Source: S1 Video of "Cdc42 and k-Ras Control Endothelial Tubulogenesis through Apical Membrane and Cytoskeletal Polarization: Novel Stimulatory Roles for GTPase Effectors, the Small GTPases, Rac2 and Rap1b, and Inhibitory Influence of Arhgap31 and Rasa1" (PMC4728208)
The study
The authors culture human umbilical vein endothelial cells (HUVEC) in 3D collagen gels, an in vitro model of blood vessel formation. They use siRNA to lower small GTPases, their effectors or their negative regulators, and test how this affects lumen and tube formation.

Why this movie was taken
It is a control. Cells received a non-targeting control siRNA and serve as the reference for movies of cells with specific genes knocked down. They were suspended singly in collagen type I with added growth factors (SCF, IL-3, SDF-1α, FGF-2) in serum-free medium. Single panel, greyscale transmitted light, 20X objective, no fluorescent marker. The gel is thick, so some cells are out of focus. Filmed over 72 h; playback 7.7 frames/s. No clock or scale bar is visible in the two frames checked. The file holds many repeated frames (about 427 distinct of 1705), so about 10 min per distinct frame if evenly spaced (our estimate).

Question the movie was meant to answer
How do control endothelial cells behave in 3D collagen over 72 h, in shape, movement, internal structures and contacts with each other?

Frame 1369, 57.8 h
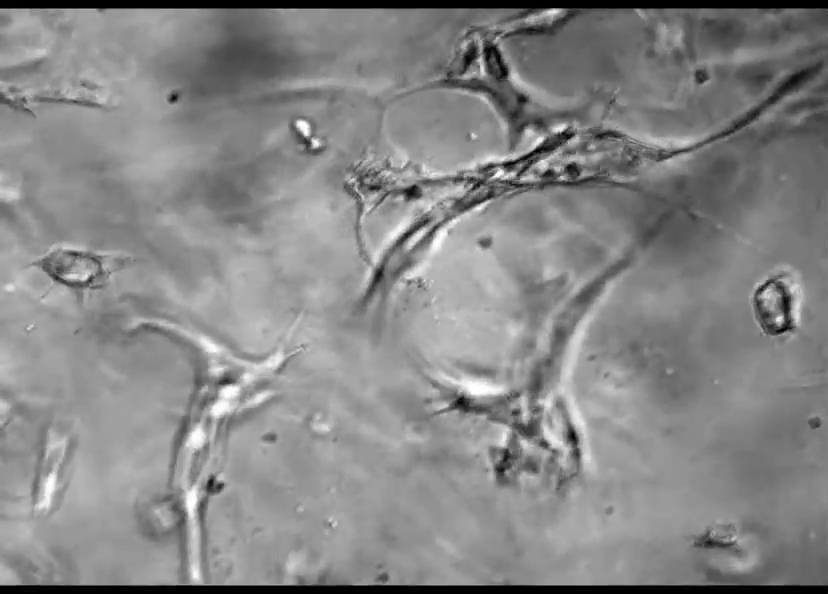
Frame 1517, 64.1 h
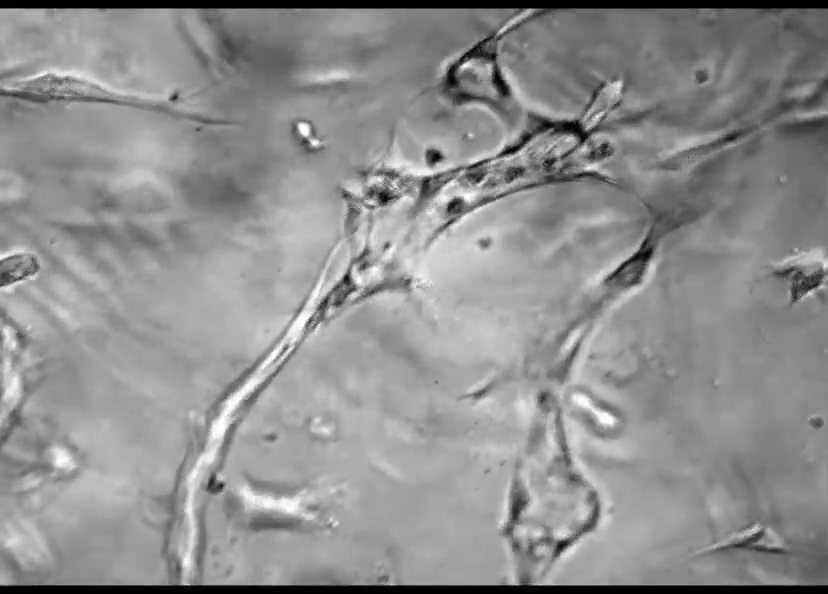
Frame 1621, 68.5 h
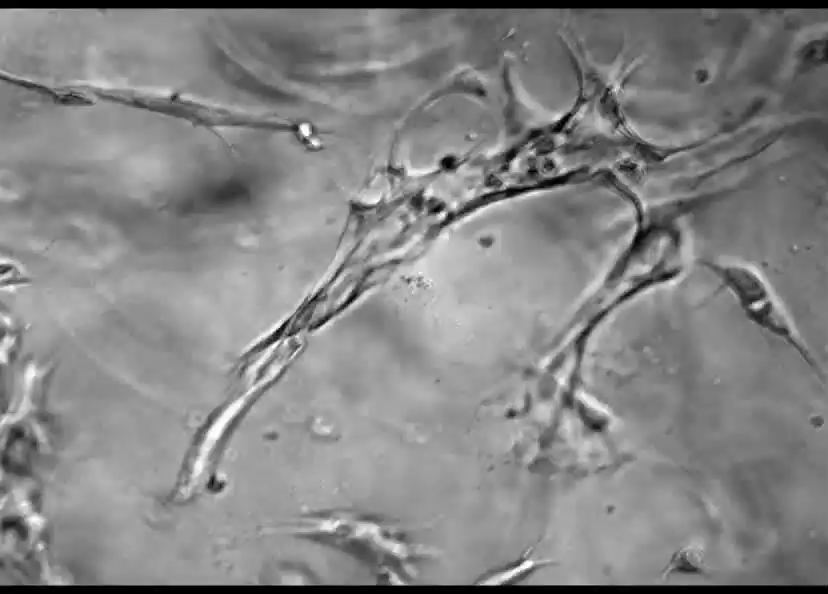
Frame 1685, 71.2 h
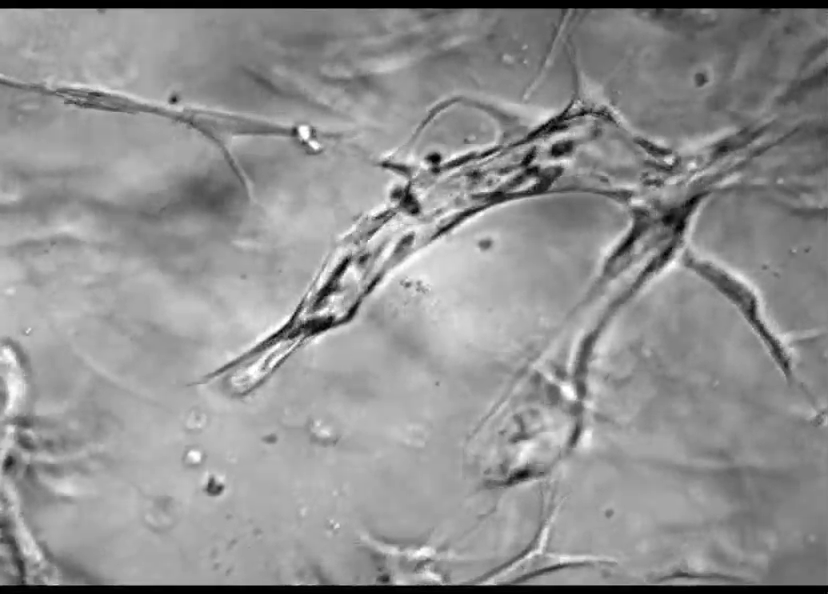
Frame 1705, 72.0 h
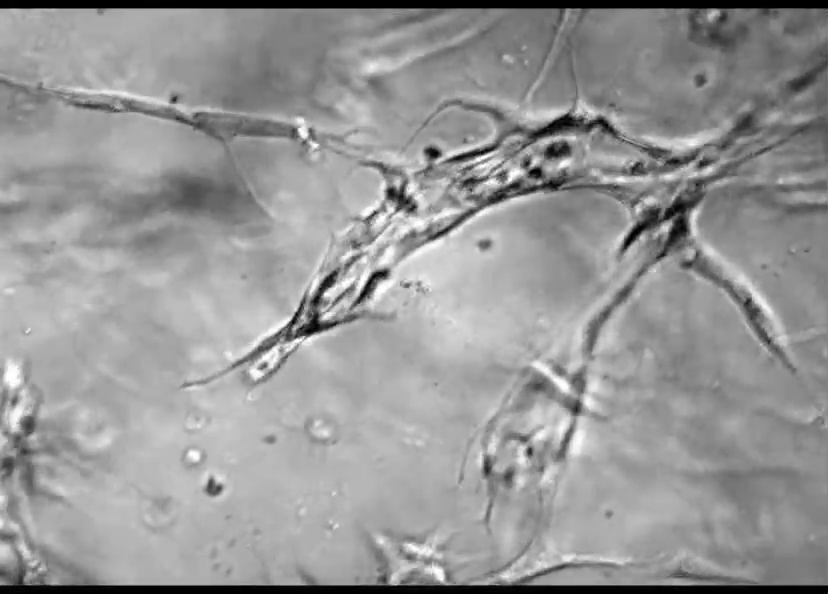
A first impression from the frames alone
The best lumen candidate arises by cells closing around an open gap, not by visible vacuole growth. Seen: at 64.1 h the junction's lower side is open and ragged. At 65.8 h an angular, bright-edged process from the main cord meets one from the lower-left cord. The notes record that this contact failed and was remade by about 66.9 h. By 67.9-68.5 h the angular seam is a smooth edge enclosing a clear space. The space was bounded by cell edges before it was sealed, and no enlarging vacuole is seen to become it. Established: endothelial lumens in collagen are usually explained by fusion of pinocytic vacuoles plus MT1-MMP proteolysis, but cells can also form lumens between them. Inference: here cells may wrap or bridge over a gap and seal it from two sides, so a mesh opening could become a tube segment. It could instead be collagen between two cords, or a thin flattened cell sheet.

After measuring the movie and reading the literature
A torn vessel junction repairs its edge
At one junction between two cords of human vessel cells, an edge breaks and is remade three times in about three and a half hours, but moving texture, probably thin cell material, already fills the space before the lasting closure, so the movie does not show cells sealing an empty gap to make a tube.

What cannot be tested comes first: with one greyscale focal plane, no membrane label and no tracer, neither a lumen nor a cell sheet can be proved. The claim rests on one junction (n = 1).

Cells of a forming vessel network can make a lumen inside themselves by fusing vacuoles, or between neighbours. The first reader proposed that two cords close around an open gap, so that a mesh opening becomes a tube segment. I asked whether the space was open when it was sealed.

The edge movements are real. The lower side is ragged at 64.0-64.1 h, an angular process makes contact at 65.7-65.9 h, contact fails at 66.0-66.4 h, and a smooth edge is rebuilt from 66.7 h. A path score along the edge follows the same cycle, although it weakens again at a few later times. Gel debris stays sharp and nearly still.

The history differs from the one reported. Cell material already joined the cords at 62.9-63.3 h; they parted at 63.4-63.5 h. An earlier closure at 64.4-64.8 h also failed. Two of three closures after the break failed. This is the reworking of an existing junction, not a first meeting.

The space is mostly not clear. A small gel-like patch exists at 63.6-63.9 h. Texture then rises to 8-10 by 64.3-65.7 h, against 1-2 in gel just outside, and turns over several times faster. After 68 h strands cross the space. Evidence against this reading: the smoothest patch drops to 1.4-1.6 at 64.4-65.4 h, brightness equals that of gel at 64-65 h, and a passing process can raise texture. In the Arhgap31 movie a true gel window ringed by cells stays at 0.5-1.1 on the same test.

A similar webbed junction occurs clearly in 1 of 5 other movies (Rasa1) and weakly in another (S14). None of the 5 showed a bare gap becoming a lumen, in a sparse search by eye.

The best reading, inferred, is that a thin junction tears, is re-covered by a lamella or thin wall, and has its free edge remade. The paper reports motility and vacuole-led lumen formation, not this event, in the parts I read; Figs 1-4 were opened, Figs 5-8 and S1-S3 were not. A review of the same culture says cells remodel within existing matrix-free tunnels. The finding is a modest example of known remodelling and does not support gap sealing as a lumen mechanism.

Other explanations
1. Cells seal a bare gap from two sides and so make a lumen (first reader): about 8%. For: a gel-like patch at 63.6-63.9 h with edges closing round it. Against: not gel-like at 64.1 h or later; cords joined beforehand; strands cross the space after 68 h.
2. The space is collagen between two cords: about 7%. For: smooth patch at 63.6-63.9 h, values near 1.4-1.6 at 64.4-65.4 h, brightness equal to gel at 64-65 h. Against: box texture and turnover several times those of gel.
3. Existing thin-walled lumen whose wall tears and reseals: about 11%. For: the paper says control cells make multicellular tubes with lumens. Against: no closed wall all round is shown and there is no tracer. The pixels cannot separate this from the best explanation.
4. Vacuole fusion makes the space: about 3%. For: inclusions in the cord; the authors' account. Against: no enlarging vacuole is traced into it. A bright-rimmed oval just above it at 68.5-69.1 h narrows to a slit by 69.3-69.6 h; it may be a vacuole or a pocket between processes, and my area measurement of it failed.
5. Focus, drift or codec artefact: about 1%. Debris is stable and the edge changes over many successive frames.

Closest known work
Nearest, PMC9441561 (opened, passages): review of the same type of culture; once matrix-free guidance tunnels exist, endothelial cells migrate and remodel within them without MT1-MMP. Same: remodelling along existing paths. Left as new: one filmed example of repeated edge loss and remaking at one junction.
PMC4728208 (opened, passages): same movie; motility and vacuole-led lumens, not this event.
PMC5598984 (opened, passages): vacuole fusion and multicellular lumens in 3D collagen; no gap sealing in the passages read.
PMC3899873 (opened, passages): model of vacuolation against cell-cell repulsion; lumens between cells are known as a class, but open between touching cells.
PMC11564304 (opened, passages): zebrafish junctions contract in cycles and straighten; similar only in edge straightening.
PMC2607016 (search result only, not opened): invertebrate lumens lined by basal surfaces; a lead.

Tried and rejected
Wide-filter region texture was replaced by a narrower filter and gel-matched boxes because edge halo leaked in. The path score follows any dark route, so it was used only with the images. Automatic area of the bright oval failed and is not used. In S14 the webbed junction (4.2) barely exceeded one gel box (3.1) though another gel box was 0.8: weak support. In Rasa1 it was 3.6-4.4 against 1.2-1.9 in gel, but the same space was already 3.3 earlier, so no open-to-covered change was measured there. The smoothest-patch test recovered gel-like values in a visible gel window in Arhgap31. Not possible here: optical sections, tracer, junction stain.

